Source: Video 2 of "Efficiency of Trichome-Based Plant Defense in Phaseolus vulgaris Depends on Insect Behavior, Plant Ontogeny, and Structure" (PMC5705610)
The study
The authors put adult leafminer flies (Liriomyza trifolii) on kidney bean plants (Phaseolus vulgaris), whose surface carries small hairs (trichomes), and use continuous video and microscopy to study how flies become caught on them.

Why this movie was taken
It shows living flies already caught on the leaf, grouped by the body part that is held. A printed title names the part: "Mouthpart" in the first frame, "Ovipositor" in the last; other titles may come between. It is ordinary colour video of whole flies, with no fluorescent marker. In the monitoring set-up, 20 newly emerged adults were placed in a clear cup with the ventral surface of a middle leaflet facing the camera, at 26 ± 2°C under constant light, for 48 h. The clips are edited together as a single panel between black bands; pale background lies beyond the leaf edge. No clock or scale bar is visible in the two frames seen, and the playback speed is not stated.

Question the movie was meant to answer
What does a fly do while a given body part is held on the leaf, and does this differ between body parts?

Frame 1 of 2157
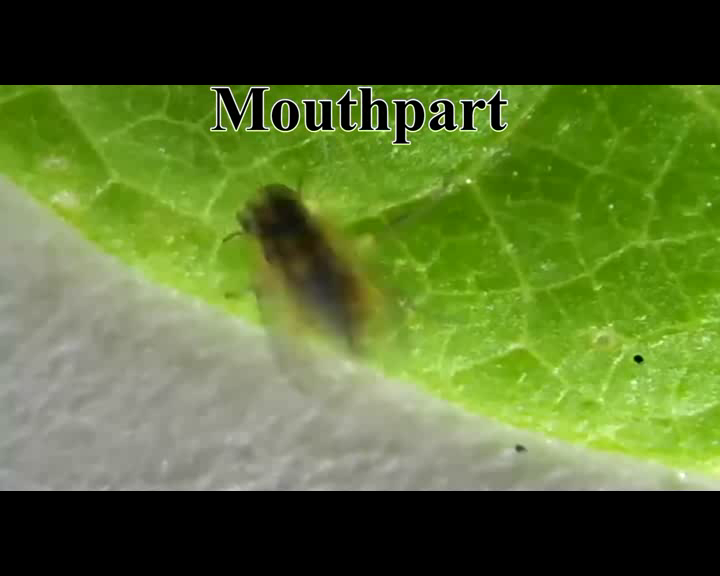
The system is an insect meeting a plant's physical defence: an adult leafminer fly on the lower surface of a kidney bean leaf, seen close to the leaf margin, where the lamina's vein network stands out. In this species the female normally pierces the leaf with her ovipositor, then either lays an egg or turns and laps sap from the wound with her mouthparts, so both organs are repeatedly pressed against the epidermis. Bean epidermis is known to bear hooked trichomes, whose stiff, recurved tips can snag or pierce insect cuticle. The experiment asks what a fly does once one part is held, and whether a fly anchored at the front behaves differently from one anchored at the rear.

This fly is held by its mouthparts, according to the title; neither the mouthparts nor the trichome holding them can be resolved. Its head and antennae are fairly distinct, while its abdomen and wings are smeared. That fits a body swinging or straining around a fixed head, with legs and wings probably still free to push. However, an abdomen raised out of the focal plane would look similar, so one frame cannot establish struggling. Later frames should show whether the head stays put while the body moves.

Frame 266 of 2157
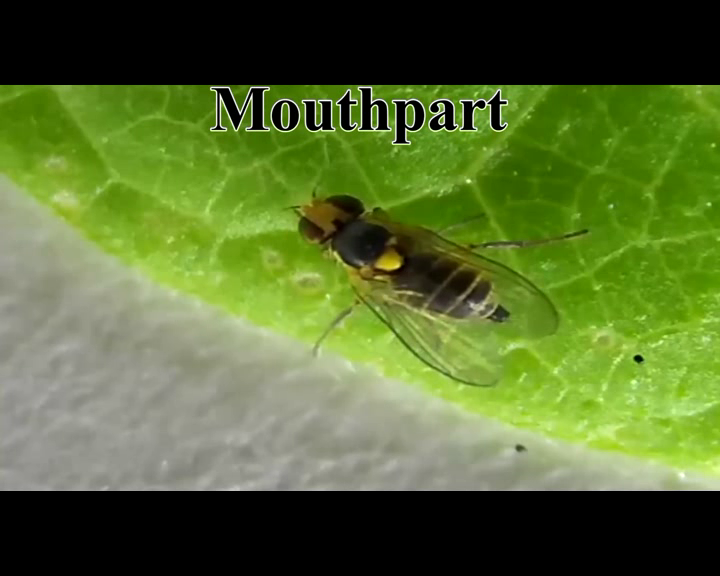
The fly alternates strenuous movement with pauses and gets nowhere, as expected of an animal tethered at the front. It first braces with its legs splayed wide, then shifts and swings its abdomen well away from the leaf margin. During this swing the front of the head stays in nearly the same place, so the body pivots about the mouth region. It then holds almost still, hind legs extended and wings slightly parted.

The tether is not rigid: the head moved by a fraction of a body length before the swing and tipped back to show its face, so my idea of a fixed head needs softening. A flexible, extensible proboscis could supply that slack, though the catch itself remains hidden.

The dark, tapering abdominal tip suggests a female with a free ovipositor. The swing also exposes ringed pale spots, probably earlier feeding or egg-laying punctures; whose they are is unknown.

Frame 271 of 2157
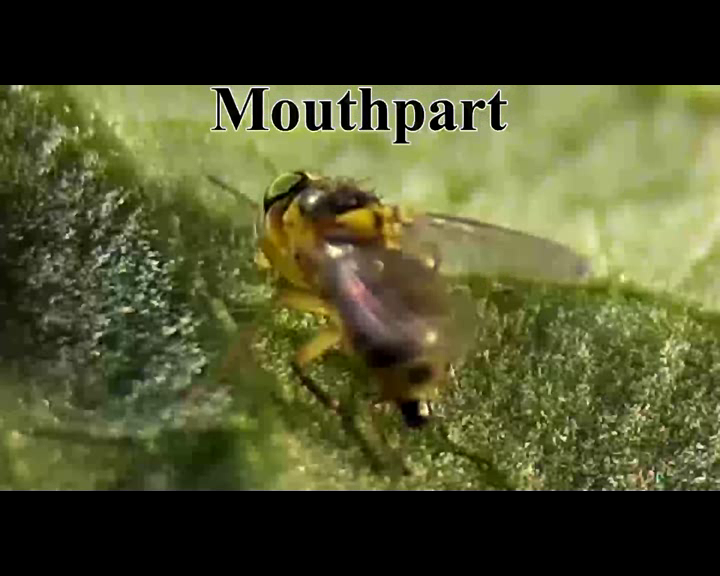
The movie has cut to a second mouthpart case, so the new posture is not the first fly's next move. This fly, possibly another individual, is seen obliquely from the side and rear. It hardly moves over these few frames, too short a stretch to tell a rest between efforts from exhaustion.

The abdomen ends in a dark, blunt tip that matches the oviscape, the hard sheath around a female's ovipositor, so this is probably a female too. Females would be especially exposed to mouthpart capture because they feed from the punctures they make. One wing is held out from the body and the legs reach toward the leaf, a stance that would suit bracing against a pull at the head but could also be an ordinary standing posture.

The mouth region is mostly covered by a foreleg, but a small pale lobe shows below the head at the leaf. It could be the tip of an extended proboscis, though here it cannot be told from part of a leg. No hooking trichome can be resolved, so the title remains the evidence for where she is held.

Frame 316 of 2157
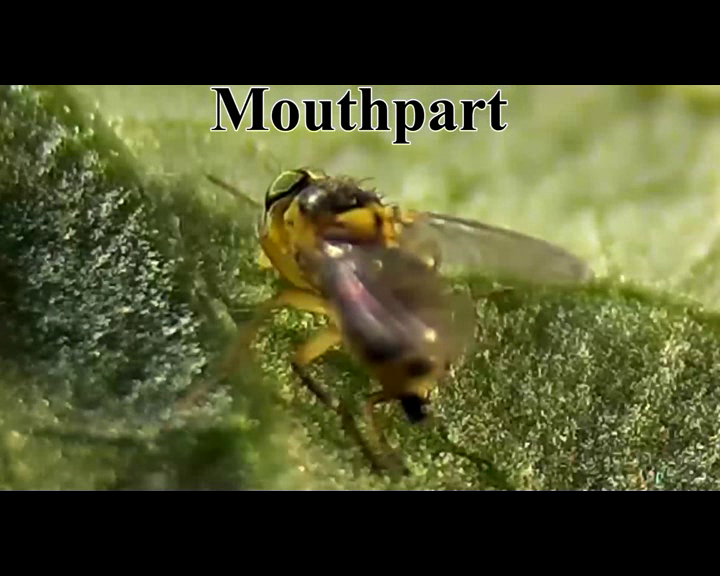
The second mouthpart-held fly stays essentially motionless, so the quiet stance noted at the cut is a sustained pause. Her head, thorax, outstretched wing and front legs keep their places, with no pivoting about the mouth like the first fly's swing. If she is pulling against the trichome, the pull is steady and produces no visible movement; she could equally be resting after effort, and stillness alone does not show exhaustion.

The only hint of activity is at the rear. The oviscape tip shifts very slightly, its pale glint shrinks, and a slender segment, probably part of a hind leg, becomes visible beside it. That could be a small hind-leg adjustment or the start of grooming, but the image also sharpens over this stretch, so the leg may simply have become easier to see. Repeated leg strokes along the tip would be needed to call it grooming.

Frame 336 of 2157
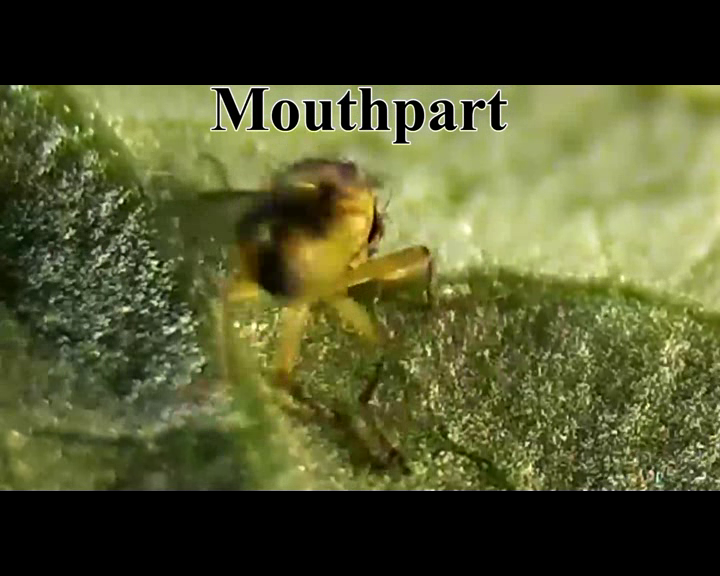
The second fly breaks her pause with a strong turning effort, so the stillness was a lull and she was not spent. She first draws in the outstretched wing and turns her back to view. After a brief hold, she throws the abdomen across to the opposite side and spreads the other wing, and the last part of the swing is so fast that her body blurs. By the end her opposite flank and leg bases are exposed.

Her head shifts and rotates but stays in the same small area, while the abdomen sweeps a much wider arc. This matches the first fly's pivot and supports a flexible anchor at the mouth. At least some feet appear to keep their place on the leaf, so her legs probably supply the turning force. The swing could twist or tug the trapped proboscis, but she gains no visible release, and the catch is still hidden. The earlier hint of grooming gains no support.

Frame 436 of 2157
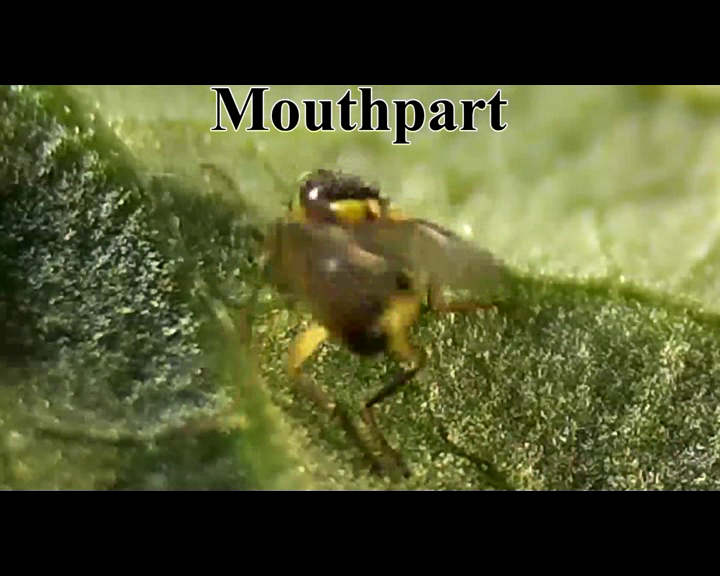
The second fly adds a pitching effort to her sideways swing, then rests and shifts again, still without getting free. She tips her abdomen steeply up from the leaf, exposing its pale underside, with her legs stretched out from the thorax like struts. Levering the rear up about a held mouth would probably pull and bend the proboscis in a new direction. Most of the head is hidden at the peak, but the small pale lobe at the leaf now looks continuous with the underside of the head and keeps its place through the lift. It is probably the tip of the extended proboscis, which would make it the pivot.

She soon lowers the abdomen and stays nearly still for most of the interval, wings apart, with only slight settling of the abdomen and its dark tip. Late on she moves quickly again, tilting her back into view and sweeping the wings rearward over the abdomen.

The visible feet keep much the same footholds throughout, so she works against a stable stance and does not walk away. Her repeated bursts and pauses now resemble the first fly's, and her free oviscape shows no sign of being caught.

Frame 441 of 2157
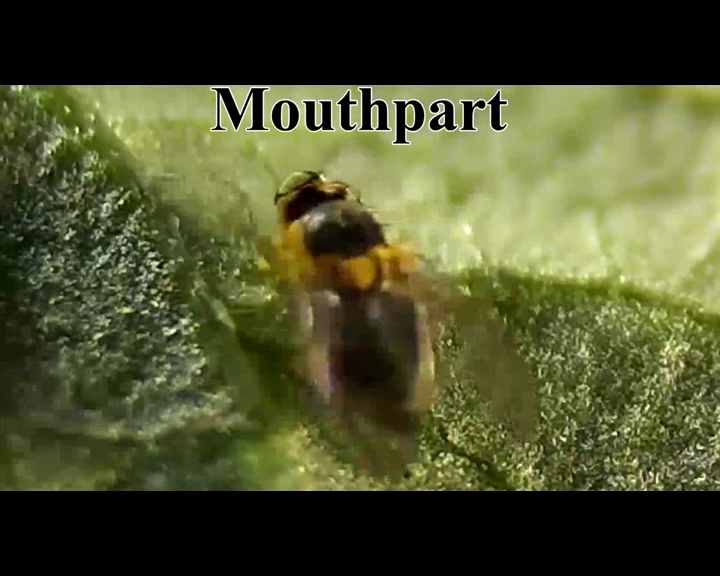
The second fly carries the burst that was beginning into a rapid whole-body tilt. Within five frames she goes from a foreshortened rear view, hind legs planted behind her, to nearly her full back on show, from head through scutellum to abdomen. The abdomen now extends rearward over the place where the hind legs had been braced. At least one wing sweeps from out at the side to a trailing position, and its blur marks it as among the fastest-moving parts. Wing thrust may be adding to the leg effort, but one sweep does not show sustained beating.

Her head comes into view at the front, still close to where its edge was glimpsed before, so she has not broken away. Lining the body up behind the mouth could turn the effort into a straighter backward pull on the proboscis, although the tilt makes any real stretching hard to judge. Her hind feet are now hidden, so whether those footholds last cannot be checked.

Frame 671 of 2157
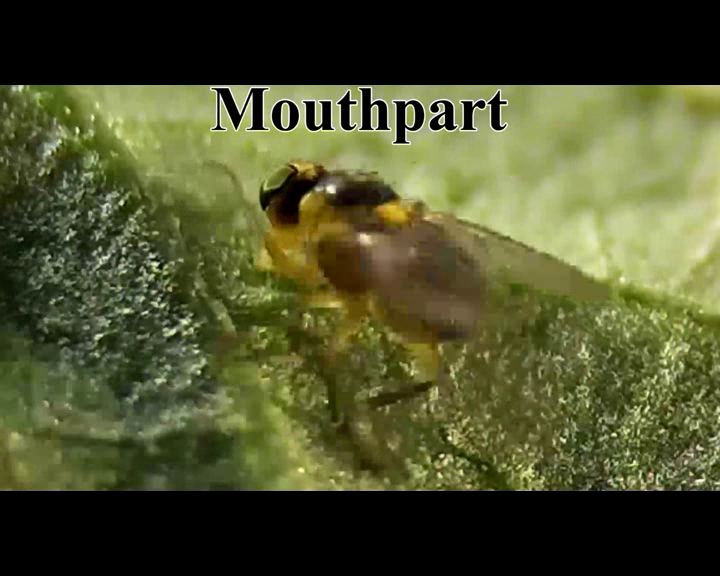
The second fly, still held, adds what looks like a backward tug to her turning efforts. For much of the interval she keeps her back in view with one wing spread and the body only shifting, so the fast tilt gave way to a quieter, braced stance. Then her head tips to expose the yellow frons between the eyes, her thorax moves back by roughly a sixth of a body length and a leg reaches out sideways. The pale lobe below her head, probably the tip of the extended proboscis, is clearly visible for much of this stretch and keeps its place on the leaf to within a few percent of body length. A body that moves while the mouth tip stays put fits a pull against a held proboscis, although a change of pitch contributes to the apparent shift. She soon returns to nearly the former posture, without visible release.

By the end she has swung her abdomen sideways, exposing her flank and hind legs, and blur suggests she is still moving. Her head stays in the same small area and an arched foreleg keeps its reach, again implying a pivot at the front. Her dark oviscape tip appears free when in view. This renewed effort argues against exhaustion. The trichome gripping the mouth is still not resolved.

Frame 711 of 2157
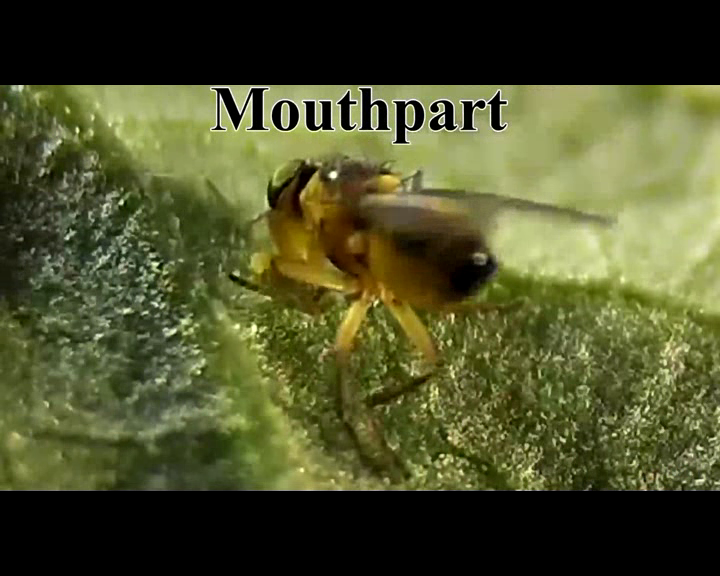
The second fly makes a seesaw effort, still held: she heaves her abdomen up while her head dips toward the leaf, holds that pose for about half the interval, then drops back. Her middle and hind legs stay straight in the raised pose, with the plainly visible feet on the same footholds, so the body rocks over its leg bases.

This view in profile refines my earlier idea that lifting the rear pulls the proboscis. Here the lift brings the head down toward the pale lobe that is probably the proboscis tip, and that lobe shows clear of the foreleg and barely moves. The shorter gap may slacken or bend the proboscis, while the head's rise away from the lobe at the end may be the stronger tug. No force can be read from the posture, and the grip itself is not resolved.

The hold is nearly motionless, with only slight rocking of the abdomen, then the wing blurs as she comes down. Pausing in a raised pose takes sustained leg effort, so it is not simple collapse. Her dark oviscape is clear of the leaf throughout, confirming that her rear is free. She gains no ground.

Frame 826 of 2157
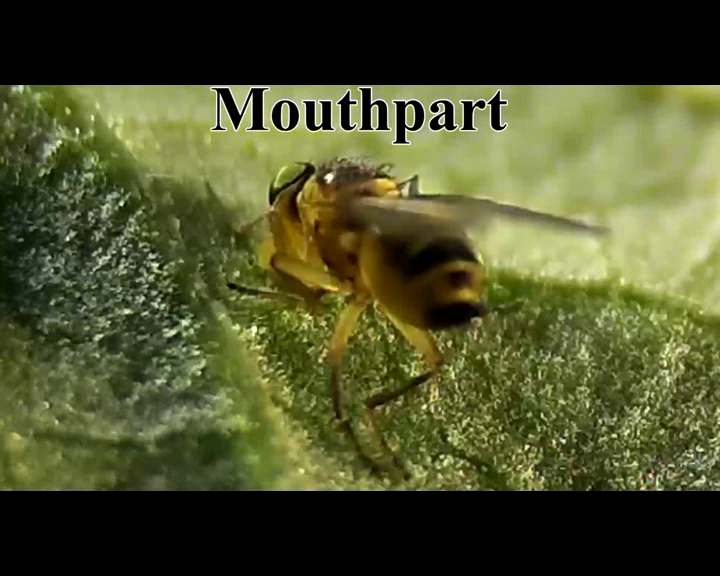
The second fly goes back to a braced rest after the seesaw effort, and only her abdomen keeps settling. In the first half of the interval it sinks and tilts until the dark tip hangs lower and the banded back of the rear segments comes into view; after that it barely moves. Her head, outstretched wing, arched foreleg and planted middle and hind legs keep their places, so the drop comes from the abdomen flexing on the thorax, probably with a slight twist, and the legs did not give way.

Lowering the abdomen is probably the end of the rocking effort. A female also bends it down to puncture the leaf, but the oviscape shows no clear contact or probing strokes, so egg-laying behavior is not supported.

She still stands high on her legs, which fits either rest or a steady pull on the proboscis. The pale lobe that is probably its tip stays visible between her head and foreleg, fixed at the same spot, but tension cannot be judged from a still posture. This is another pause without release, and her earlier recoveries caution against calling it exhaustion.

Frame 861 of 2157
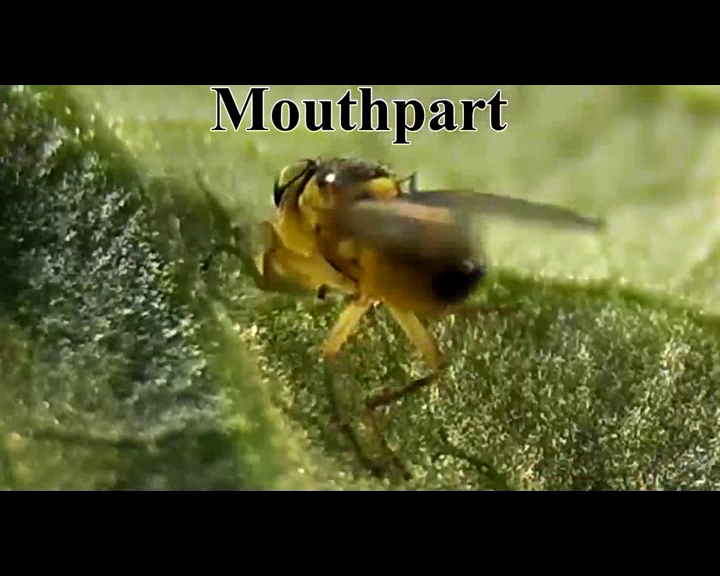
The second fly ends her rest with another seesaw effort, so the pull on her mouthparts still provokes bursts rather than giving way to exhaustion. She rises within about a dozen frames, holds the abdomen high only briefly, then drops back faster than she rose to nearly her former stance, without visible release. The repeat suggests she is cycling through a few escape movements.

This time the legs can be seen doing work: the near middle and hind legs extend and lift the rear of the thorax while their feet keep their footholds. That refines my picture of a body simply rocking over straight legs. The head dips forward at the peak and returns on the drop, which probably loads the proboscis differently in each phase. The foreleg now covers most of the mouth region, leaving only a sliver of the pale lobe in its old place.

Early on, her near foreleg gives up its forward reach and folds beneath the head and thorax. She may be re-bracing close to the catch; no pushing or cleaning strokes can be made out. Her dark oviscape swings freely throughout.

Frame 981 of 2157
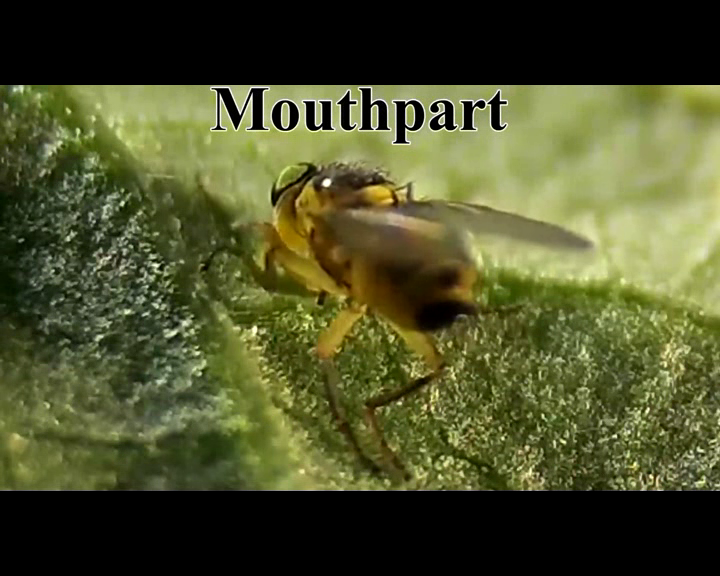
The second fly settles into another braced rest after her seesaw, and the recovery repeats the one after her previous lift. Her abdomen sinks gradually, bringing the banded back of the rear segments into view, then nearly levels off. The outstretched wing follows later, its tip drooping over the second half of the interval without beating. Head, thorax and planted middle and hind legs barely move, so the change is mainly abdominal flexion and wing lowering, probably as muscles used in the heave relax.

The slow settling contrasts with the fast drop before it, suggesting a cycle of brief effort followed by gradual postural recovery. Her legs still hold the body high, so she has not collapsed, though a steady pull on the hidden mouthparts cannot be excluded. Her near foreleg stays folded beneath the head without clear pushing or cleaning strokes. The oviscape hangs lower but shows no probing, so this again does not look like egg-laying. She remains in place.

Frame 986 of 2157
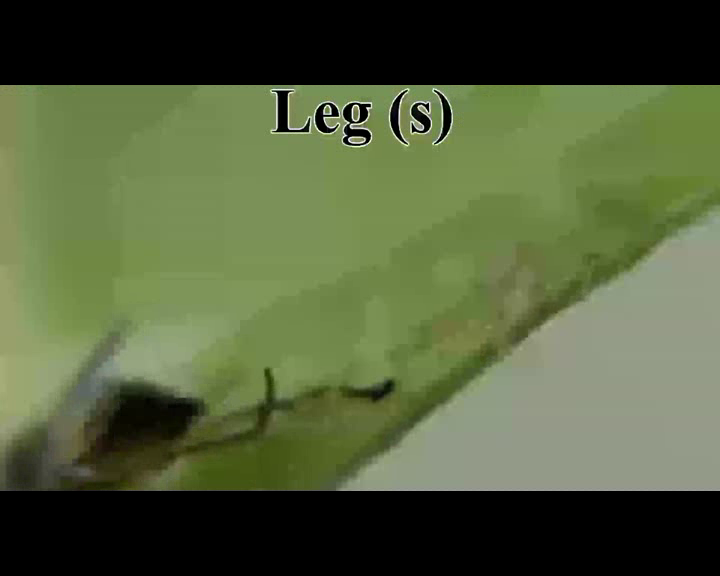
The movie now turns to flies held by the legs, so this is a new case and the second mouthpart fly's outcome stays unknown; she was never seen to get free. A leg catch poses a different mechanical problem: the held limb is one the fly needs for walking and bracing, while the mouthparts and ovipositor may be free.

This fly, only partly in view near the leaf margin, has its rear toward us if the dark, tapering wedge is the abdomen tip, perhaps with an oviscape. One or more slender legs, probably hind legs, reach well beyond that tip, and one ends in a dark, bent foot. A long, nearly straight leg behind the body would suit a fly pulling away from a caught tarsus, and in other insects hooked trichomes snag tarsi. The same pose could be a kick or hind-leg grooming. Coarse detail hides any trichome, and only a foot staying put while the body moves would identify the held leg.

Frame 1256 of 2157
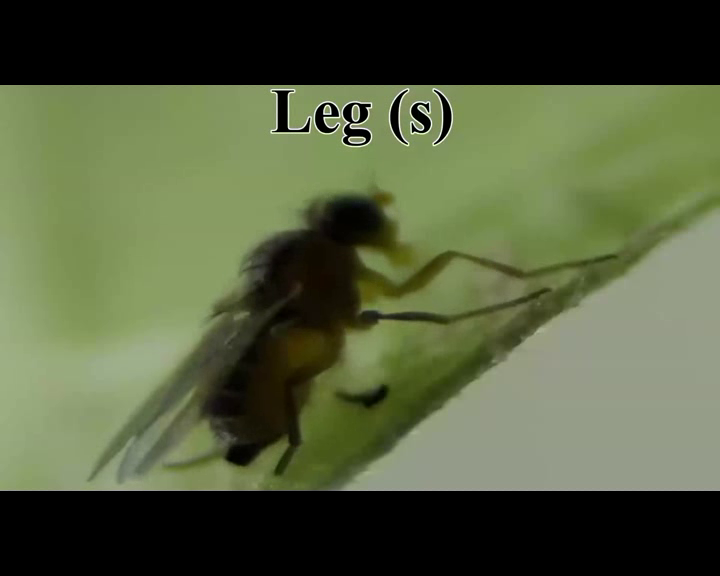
The fly is held by one foot, on a middle or hind leg. The dark, bent tip stays in one place while her body shifts, leaves most of the view, returns and turns from rear-on to side-on with her head toward the leaf margin. That passes the test set earlier and argues against a kick or grooming. Her leg is drawn out long when she is far away and folds when she comes close, so it acts as a jointed tether that gives her a much wider range than the mouth-held flies had.

In the last part she tilts steeply upright, fore and middle feet braced near the margin. The dark foot stays put, with a thin stretch of leg that fades out close to her body, and no link can be followed from there. This is weak evidence for a torn tarsus: the leg could still be traced to the foot until just before she reared, and its paler upper segments probably lie against her body or blend with the leaf. The leg ending below her abdomen is a different one. Her oviscape is free.

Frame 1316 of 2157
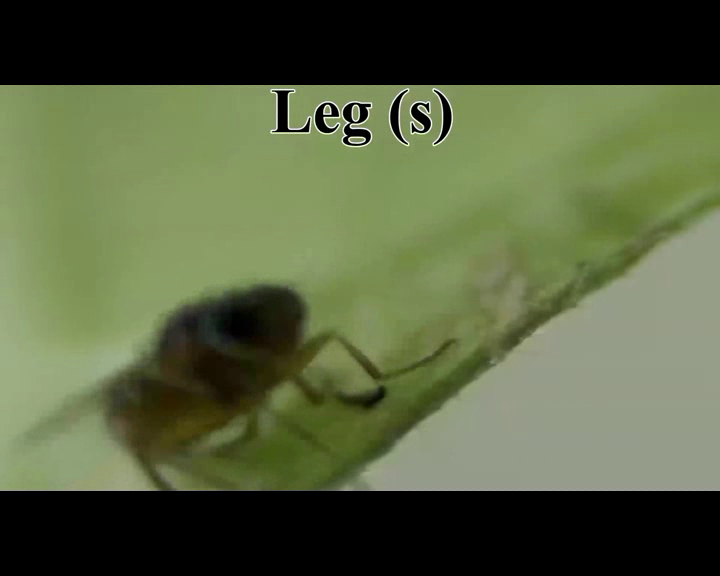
The leg-held fly makes a fast burst of heaving but does not leave, and the burst shows that her foot is still attached. After a short still period her head and thorax jerk back while her rear stays near its place, and this opens a gap in which a pale, sharply bent limb runs from her body to the dark foot. She then pitches forward toward the margin, wings along her back, and the pale limb loops down to the foot again. She rears upright once more, and finally drops and shifts backward, turning her head and pulling her forefeet back from the margin.

The foot keeps its place through all this. The leg is evidently a folded tether whose pale upper segments are easily lost against her body or the leaf, so I see no support for a torn tarsus. Late in the burst another leg crosses in front of or behind the foot and reaches out past the margin, which makes the link hard to follow at the very end.

Her fore and middle legs repeatedly plant and reset, probably supplying thrust in alternating directions. The oviscape shows no sign of being caught when visible.

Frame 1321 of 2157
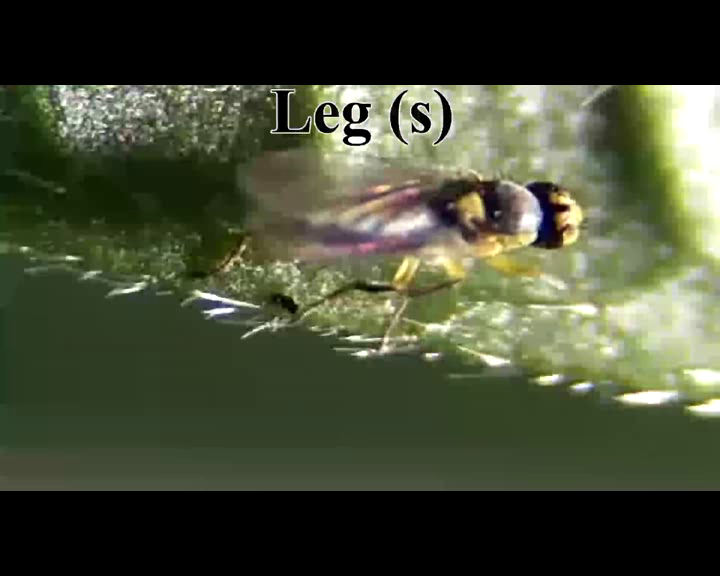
The movie cuts to a second leg-held case, so the first fly's outcome stays unknown; she was last seen still tethered. This fly, probably another individual, stands along a leaf margin fringed with pale, pointed hairs. This is the first clear view of individual trichomes, though they look mostly straight, and no hook can be seen gripping a foot.

Several legs reach toward the fringe. One long, dark leg, probably a middle or hind leg, stretches back beneath the body toward a dark lump among the hairs, which could be a snagged tarsus or debris. Another drops to the margin, and a third trails behind the wings. More than one foot might be caught, as the title's "Leg (s)" allows.

The head and thorax are sharp while the wing tips are smeared, which would suit wing movement while the body is held back, but the tips may simply be out of focus. The abdomen is hidden, so neither sex nor oviscape can be judged. Whichever foot stays put when the fly moves will identify the catch.

